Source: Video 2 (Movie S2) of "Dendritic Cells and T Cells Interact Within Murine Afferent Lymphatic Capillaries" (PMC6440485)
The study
The authors use intravital microscopy in the inflamed ear skin of living mice to study how dendritic cells and T cells behave in afferent lymphatic capillaries, the initial vessels through which cells leave the skin towards draining lymph nodes.

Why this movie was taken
It documents the behaviour of T cells in lymphatic capillaries. The ear skin of hCD2-DsRed × Prox1-GFP mice was inflamed by a contact hypersensitivity response. T cells are red (DsRed) and lymphatic vessels green (GFP); dendritic cells are not labelled in this setup. White lines are tracks of selected T cells. The file opens with a title card and, according to its description, contains more than one movie; the exact number of clips is not stated, and the clock may restart between them. Images are 3D reconstructions of z-stacks taken every 15 s, played at 20 frames/s (300× real time). The clock reads h:min:s and shows 0:40:00 in the last frame. Scale bar 30 µm in the last clip.

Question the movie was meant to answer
How do T cells in lymphatic capillaries of inflamed skin behave over time, and do individual cells differ in their movement?

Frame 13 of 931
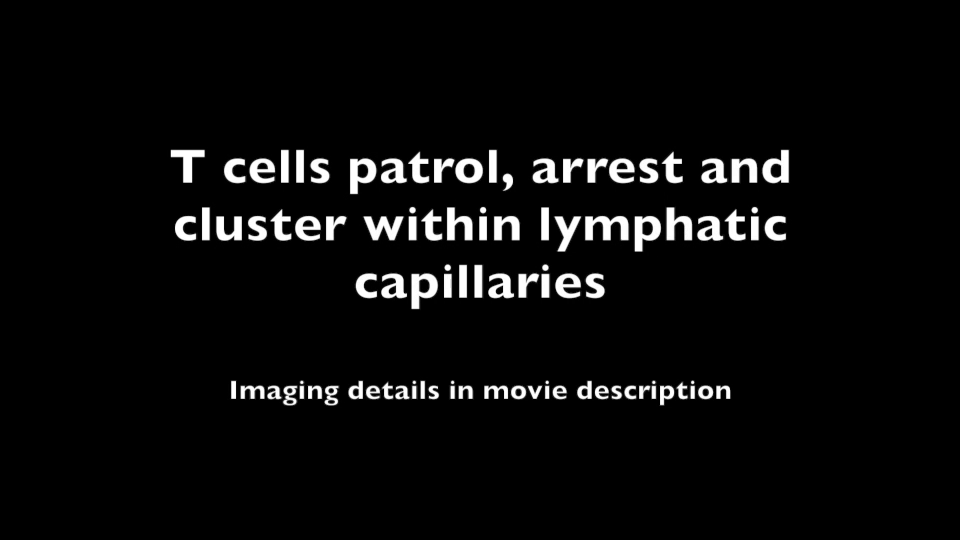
Lymphatic capillaries are the blind-ended vessels where T cells begin their journey from skin to the draining lymph node. Their walls are a single layer of endothelial cells, marked here by Prox1-GFP because Prox1 sets lymphatic identity. Other work shows that loose, flap-like junctions let fluid and leukocytes in, and that CCL21 from the endothelium guides CCR7-bearing T cells and dendritic cells. Flow in these capillaries is weak and they lack the pumping muscle of collecting vessels, so a cell inside must probably crawl along the wall until it reaches a collector that can carry it passively.

Contact hypersensitivity fills the ear skin with T cells, visible through hCD2-DsRed, and inflamed endothelium typically raises adhesion molecules such as ICAM-1, which could help T cells grip, crawl or stop. The tracks should separate steady drift with lymph from active, turning migration. Dendritic cells are unlabelled, so a T cell that halts could be touching an unseen partner.

No tissue is visible yet: this frame is a title card, stating the authors' conclusion that T cells patrol, arrest and cluster inside these vessels. I take that as a claim to test against the cells, whose starting state is still unknown.

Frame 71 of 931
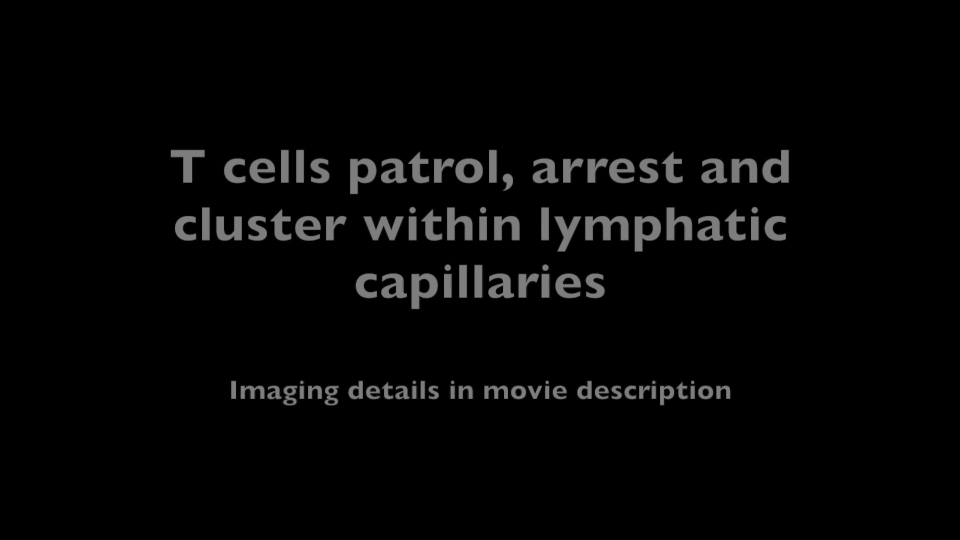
The T cells and lymphatic vessels are still out of view: the title card is only fading out, so this interval says nothing about how the cells behave, and the 15 s sampling has not yet yielded a single position.

What the coming frames can settle is worth fixing now. A T cell that patrols should turn and reverse along the Prox1-GFP endothelium, which passive carriage by one-way lymph could not easily produce. An arrested cell should hold its place while neighbours keep moving, which would point to local adhesion or contact with a partner rather than to a general loss of motility. A true cluster should keep several T cells touching over many time points, since crawling cells in a narrow vessel will also meet briefly by chance. Cells lying above or below a capillary could pass for luminal ones in projection, so staying within the vessel's borders matters too.

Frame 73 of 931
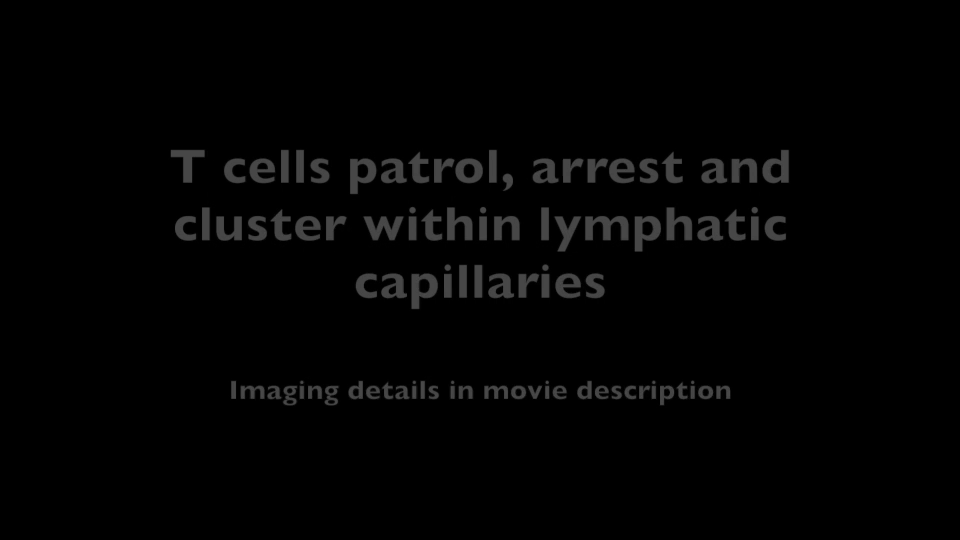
The T cells and lymphatic capillaries have still not appeared. The title card is only fading further, so this interval adds no evidence about crawling, arrest or clustering, and no earlier expectation is strengthened or weakened.

One point about time scale will help once the cells come into view. In steady-state skin, T cells crawl at about 4–5 µm/min, and faster cells are recruited during inflammation (PMC8161367), so between 15 s samples a motile cell should shift by only a fraction of its own length. Active crawling would therefore be followed as near-continuous steps, whereas a cell swept along by brisk lymph flow would jump or vanish between samples. For the same reason, a stop must last many samples before it counts as arrest, because crawling T cells commonly pause briefly before turning.

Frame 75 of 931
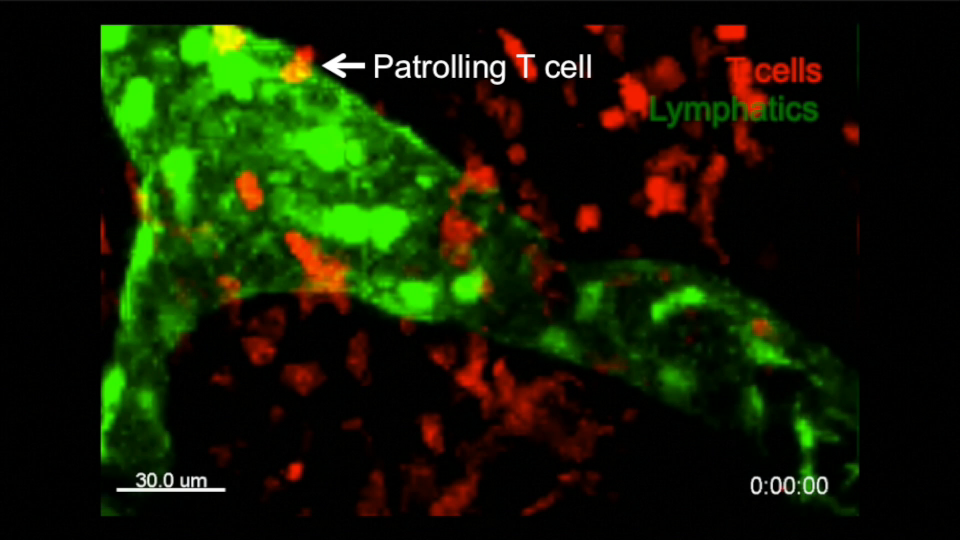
Inflamed skin is now in view at the clip's zero time: T cells crowd the tissue around a branching lymphatic capillary, while only a few lie within its outline, so most are still interstitial. The Prox1-GFP endothelium forms a broad chamber, roughly 50 µm or more across, that tapers toward a narrower segment. Its brightest patches are probably the thick, nucleus-containing parts of endothelial cells, with thinner cytoplasm between them.

A compact T cell overlies the middle of the chamber, the one labelled as patrolling sits at its margin, and an elongated T cell or small group spans the opposite wall. That last position could mean entry through the endothelium, but overlap in depth is equally possible.

I earlier called the vessel narrow, but this part is several T-cell widths across, so cells have room to pass without touching and lasting contact would be more meaningful. One time point cannot yet show patrolling.

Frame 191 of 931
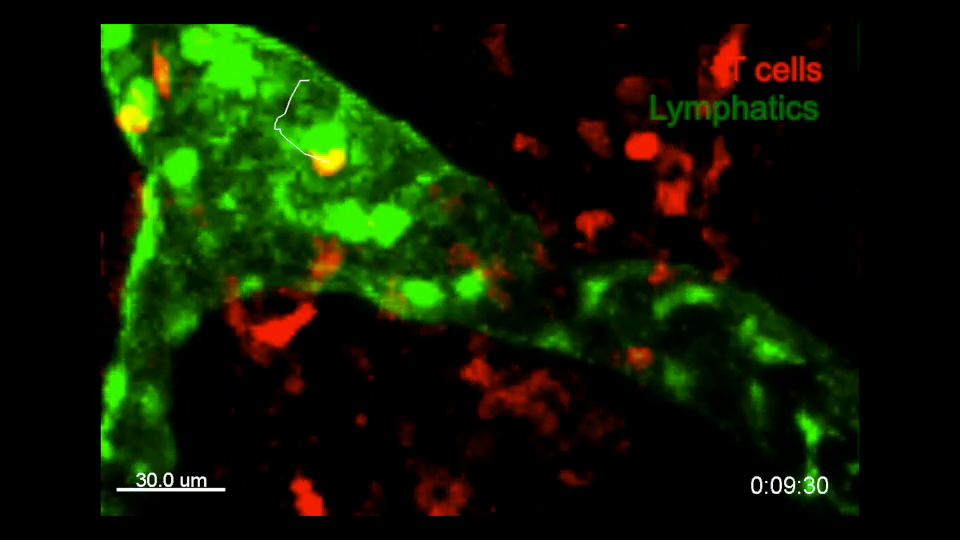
The labelled T cell is crawling inside the capillary in a stop-and-go way rather than riding the lymph. It lingered beside the wall for about six and a half minutes, shifting by less than a cell length, then left. By 9:30 its track covers roughly 30–35 µm, almost all within the last two and a half minutes, or about 13 µm/min. It turned sharply mid-path, first heading along and away from the wall, then swinging across the chamber. It now overlaps a thick endothelial cell body. The endothelium itself stayed in place, so tissue drift cannot explain the path. A pause followed by a turn suggests actin-driven crawling, probably gripping the endothelium through integrins, though that contact and the adhesion are not resolved here.

Two other T cells appear to leave. The compact cell mid-chamber crawls down to the lower wall, stretches as it nears the border around 3:15 and lies in the tissue by 4:30. A bright cell separates from the group at that wall and is outside by about 3:15, while dimmer T-cell signal stays behind. Each follows a continuous path from inside the outline to outside, which fits exit back into the skin, an event reported for T cells (PMC8161367), although sliding past at another depth remains possible. Interstitial T cells change shape and rearrange, so motility is general here.

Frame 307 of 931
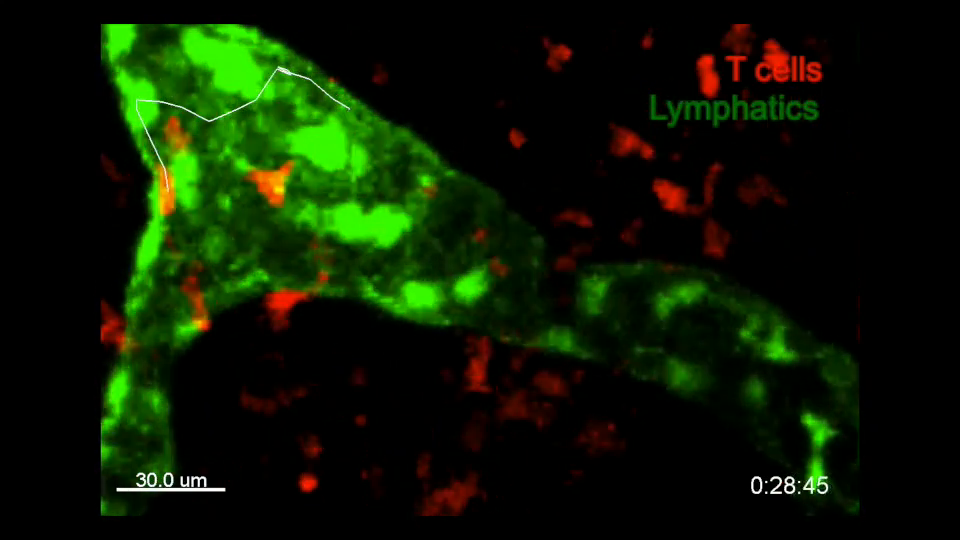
The tracked T cell is now patrolling: it tours the capillary chamber repeatedly instead of being exported with lymph. It crossed to the tapered end by 12:30, made a U-turn there without entering the narrower segment, and by 15:45 was back near mid-chamber. It then skirted the lower wall, climbed, looped, and by 28:45 had reached the far wall and crawled down along it, elongated. At roughly 20 µm/min in projection, it moves faster than before. These reversals make passive carriage unlikely and fit crawling with weak net guidance, in flow probably too feeble to set direction.

An interstitial T cell seems to join it. Around 14:30 this cell reaches the lower wall, straddles the border with a thin tail still outside at 15:00, and by 15:30 overlaps the chamber and touches the patroller. Two T cells then part, one along the lower wall and one up over the large endothelial cell body into the upper chamber. This fits entry through the wall, though depth is unresolved and the two could have swapped identity while touching. The meeting lasted about a minute, so it is not a cluster.

T-cell signal stays at the lower wall, but from about 20:00 it lies flat against the outer side of the border. With cells joining and leaving it, it is more likely a succession of visitors than one retained cell.

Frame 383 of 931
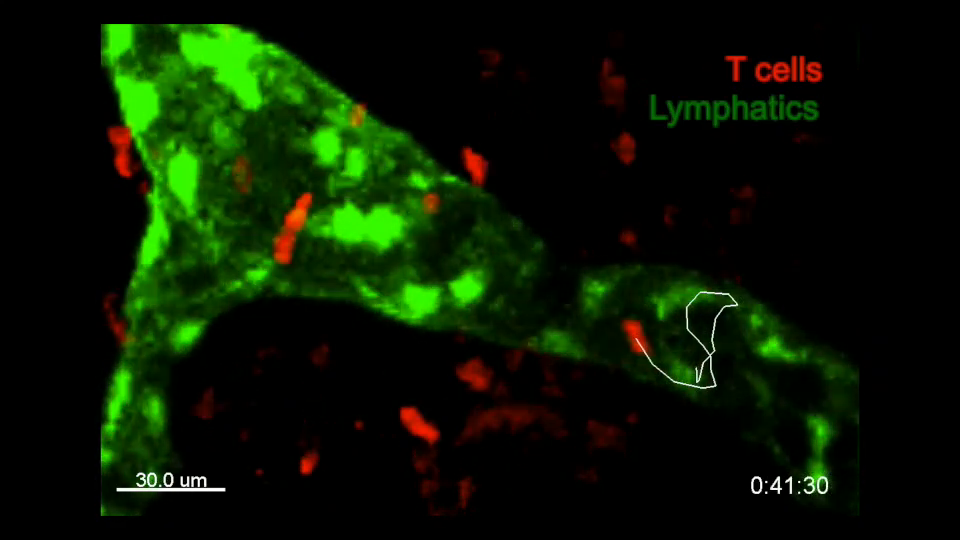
The patrolling T cell has left the chamber and is now surveying the narrower segment, so its earlier U-turn marked no lasting boundary. It followed the far wall and then the lower wall, passed through the constriction around 35:00, and reached the segment's lower border by 37:00. There it crossed to the opposite wall, looped back, and by 41:30 was heading toward the chamber again. Its speed stayed near 20 µm/min when averaged over several minutes, so the constriction neither trapped it nor swept it away. The renewed reversal supports self-driven crawling, probably with the endothelium as substrate, over transport by lymph.

Another T cell probably exits. It sat almost still within the chamber's lower corner from about 31:00 to 33:30, met a second T cell that then crawled into the adjoining vessel branch, and stretched to the far wall by 34:30. It overlapped the bright endothelium at 35:00, straddled it at 35:30 with its rear still inside, and lay against the outer face from 36:00 to 39:00. This continuous path favours crossing over mere overlap, but depth is still unresolved.

The signal at the lower wall shrank after 31:00 and was gone by 35:00. An elongated T cell, or two end to end, now lies mid-chamber; no lasting cluster has formed.

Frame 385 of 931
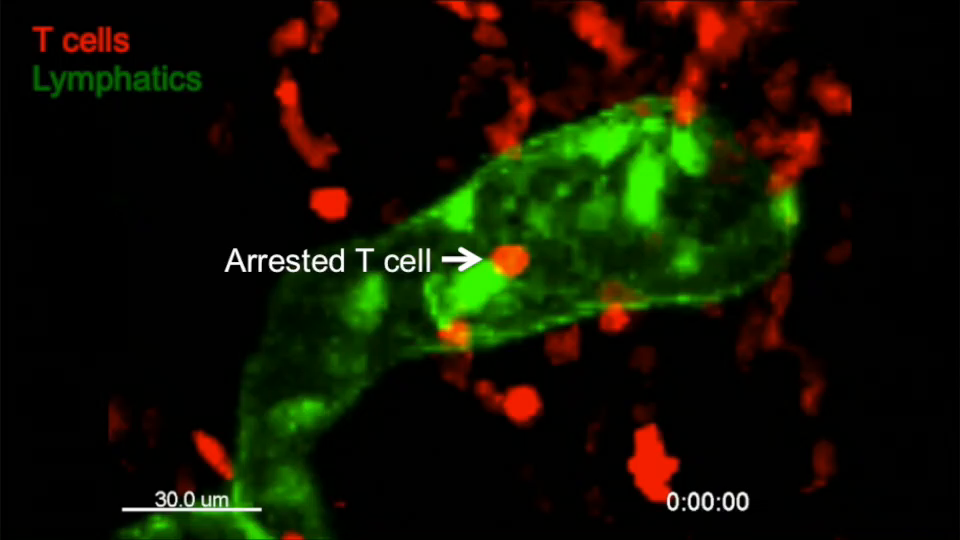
The recording has moved to a different lymphatic capillary with the clock back at zero, so the patrolling T cell was last seen inside its vessel at 41:30 and its eventual fate is unknown. This capillary ends in a rounded bulb about 40 µm wide, probably a blind tip where cells and fluid first enter, and narrows toward a junction. T cells crowd the skin around the tip, and several touch or overlap its border, but one time point cannot separate entry from overlap in depth.

The T cell labelled as arrested is compact, about 8 µm across, and lies against a thick endothelial cell body. Crawling T cells usually polarise and stretch, so rounding would fit a cell that has stopped, perhaps held by integrin adhesion to ICAM-1 or by an unlabelled dendritic cell. Similarly round T cells sit in the tissue outside, however, so shape alone proves nothing. Arrest requires it to hold this spot while neighbours move.

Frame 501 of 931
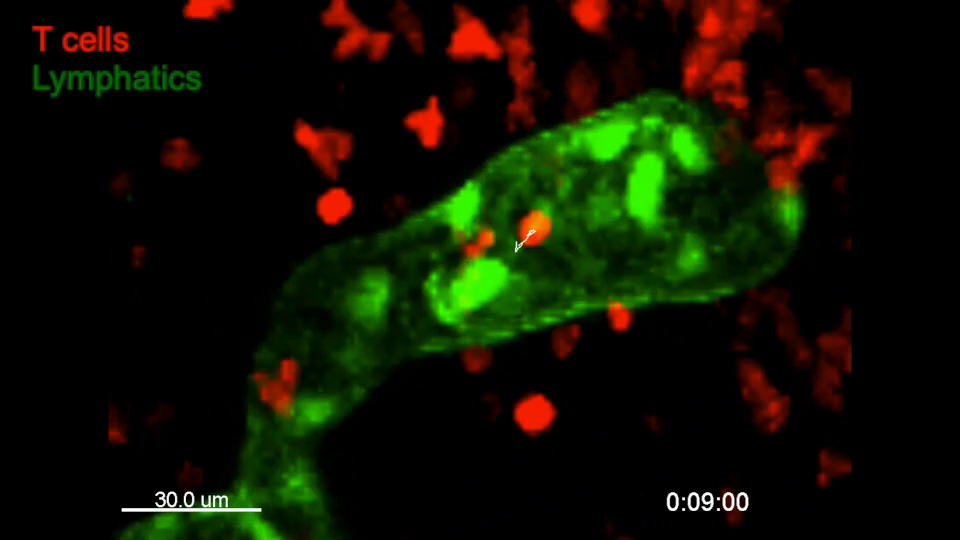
The labelled T cell is arrested in the sense of nearly immobile rather than fixed. Over nine minutes it stays round and moves only about one cell diameter, roughly 1 µm/min, against about 20 µm/min for the earlier patroller. It shifts slightly, doubles back by 5:45, then edges away from the thick endothelial cell body it had overlapped, so that particular spot is not holding it. Weak adhesion nearby, an unlabelled dendritic cell, or simply a lack of polarity could each explain this.

Motility is not lost everywhere. The T cell straddling the lower wall at zero time and 2:30 appears to reach the endothelial cell body by 5:45 and lie beyond it by 9:00, about 20 µm away, as irregular, perhaps squeezed pieces. That is compatible with entry through the wall, but depth and identity are uncertain. Two round interstitial T cells also stay put, so rounding with arrest is not specific to the lymphatic lumen.

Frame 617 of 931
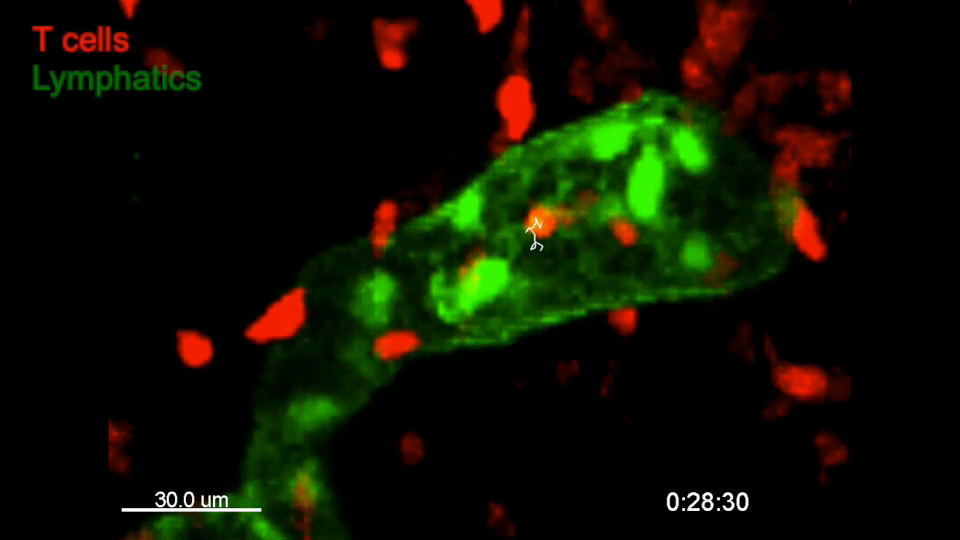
The labelled T cell is now truly arrested. From 12:30 to 25:00 it stays round and within about 1–2 µm of one spot, while other T cells pass, so neither tissue-wide loss of motility nor lymph flow sets its behaviour. It sits away from the thick endothelial cell bodies, held probably by integrin adhesion to thinner endothelium or by an unlabelled dendritic cell. Around 25:15 it shifts about 4 µm just as fainter T-cell signal appears against it, and this contact still holds at 28:30. A bright T cell also reaches in from the upper wall, touches the pair near 27:45 and is outside again by 28:30, so company need not hold a visitor.

Other T cells appear to cross the vessel. One narrows at the lower wall at 15:15, bulges inside by 16:00, curves around the thick endothelial cell body and leaves through the upper wall at about 18:15–19:15. One of the two round interstitial cells I used for comparison starts crawling after 19:00, reaches the neck at 20:00 and lies well inside its outline by 24:00; the other is gone by 17:00. Bending around an endothelial cell body fits real passage through the lumen, though sliding over or under it cannot be excluded. The luminal arrest outlasts the pauses of both round cells.

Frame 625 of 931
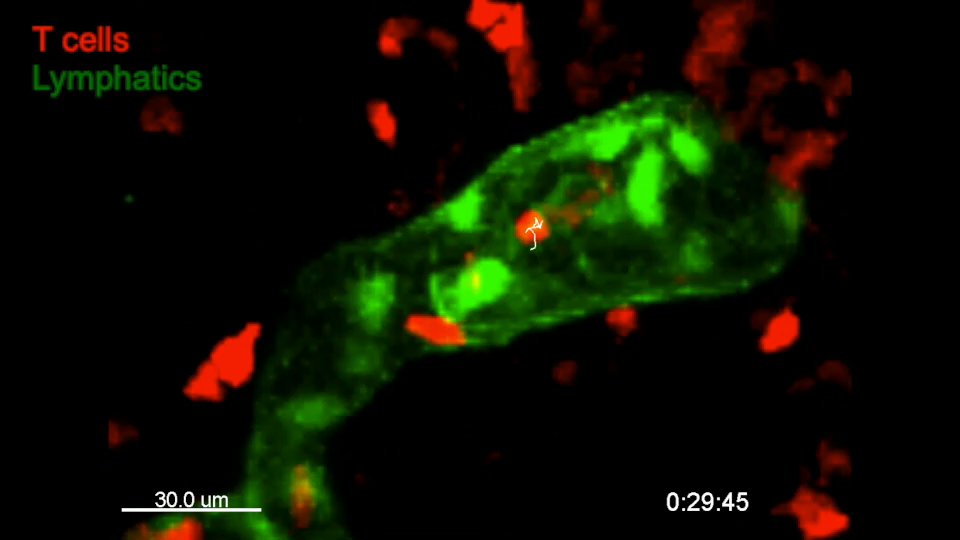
The labelled T cell remains arrested: it is round again and moved only about 2 µm in 75 s. The faint signal against it, present since about 25:15, now stretches some 15–20 µm toward a thick endothelial cell body while the arrested cell keeps its shape, so it is more likely another T cell, thinly stretched or at a different depth, than renewed polarisation. A compact T cell reached the strand's far end by 29:00 and then faded from view, so it may have joined the strand or changed depth. Contact of more than four minutes is more than a chance meeting of crawling cells, but how many cells are involved is unclear, so I would not call it a cluster.

A T cell that had been inside the neck's outline for several minutes probably exits. It straddled the upper wall at 28:00, was outside by 28:30 and then crawled away at roughly 17 µm/min. The cell in the neck had just met another T cell, so which of the two left is uncertain, and passage at another depth remains possible. Presence within the vessel outline therefore does not commit a cell to drainage. At the lower wall, a T cell advanced about 8 µm, turned, then lay along the border, probably crawling on endothelium, with depth unresolved.

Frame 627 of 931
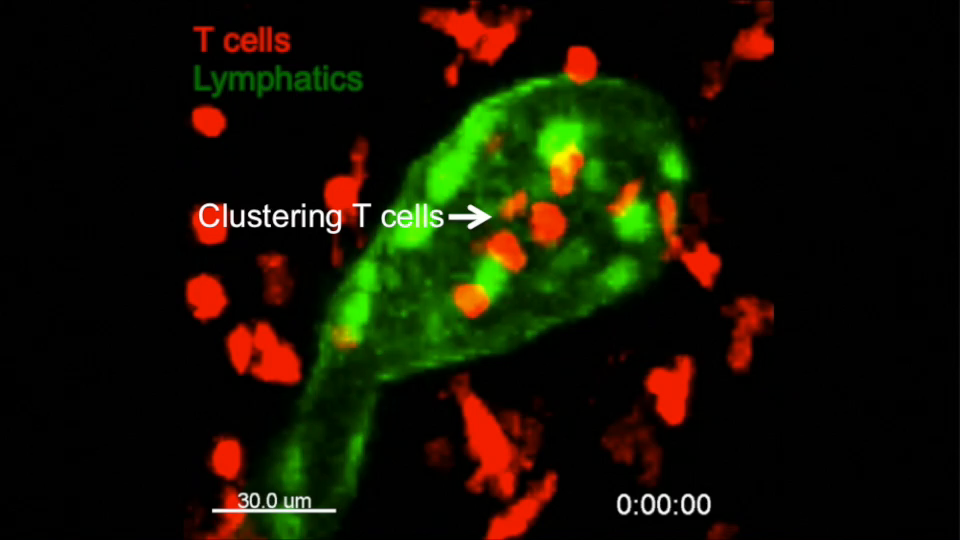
The recording moves to a third lymphatic capillary with the clock back at zero. The arrested T cell was therefore last seen still held at 29:45, and whether the strand beside it became a lasting contact stays unresolved.

This capillary ends in a broad, probably blind bulb, roughly 60 µm across, that funnels into a segment about 20 µm wide. More T cells overlap its interior than in either earlier vessel. The labelled group is a loose row of three roundish cells, each about 8–9 µm across, plus a smaller fragment. Neighbours lie within a few micrometres of each other, but not all touch. One or two border a thick endothelial cell body.

Such grouping could reflect a shared adhesive patch, local chemokine, or an unlabelled dendritic cell presenting antigen to several T cells. Chance crowding or overlap in depth fits equally well so far. Clustering requires these cells to stay together, or gather repeatedly, while others move through the bulb.

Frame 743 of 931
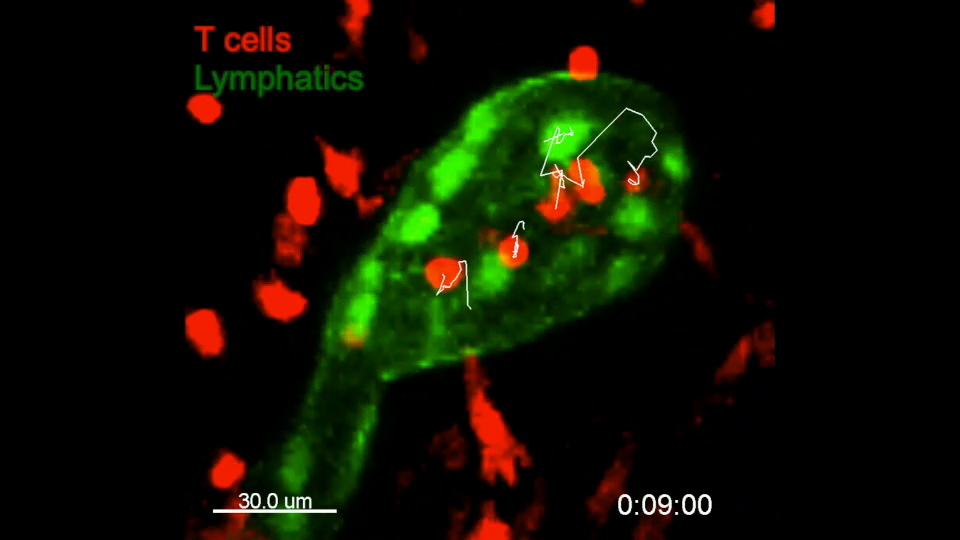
Inside the bulb, T cells remain near one another but change position and partners, so this is loose, dynamic grouping rather than a fixed clump. In the first two and a half minutes several cells link briefly into a chain between the lower and upper groups, which breaks as they crawl on. The two lower tracked cells stay local over nine minutes, one shifting by about a cell length and the other doubling back near its start, while their spacing varies between about 13 and 24 µm without contact. Around the large endothelial cell body, T cells gather closely by 2:45, overlap it at 6:00, and by 9:00 two lie in contact just below it. A fourth tracked cell visits this area, leaves for the far wall and turns back, so passing through does not bind every T cell.

Shared local adhesion, chemokine or an unlabelled dendritic cell could slow successive visitors, but chance encounters in a crowded bulb remain possible.

Outside, an elongated T cell extends its tip to the lower wall, probably probing, with no crossing seen. A round cell at the bulb's top stays put, so local retention is not exclusively luminal.

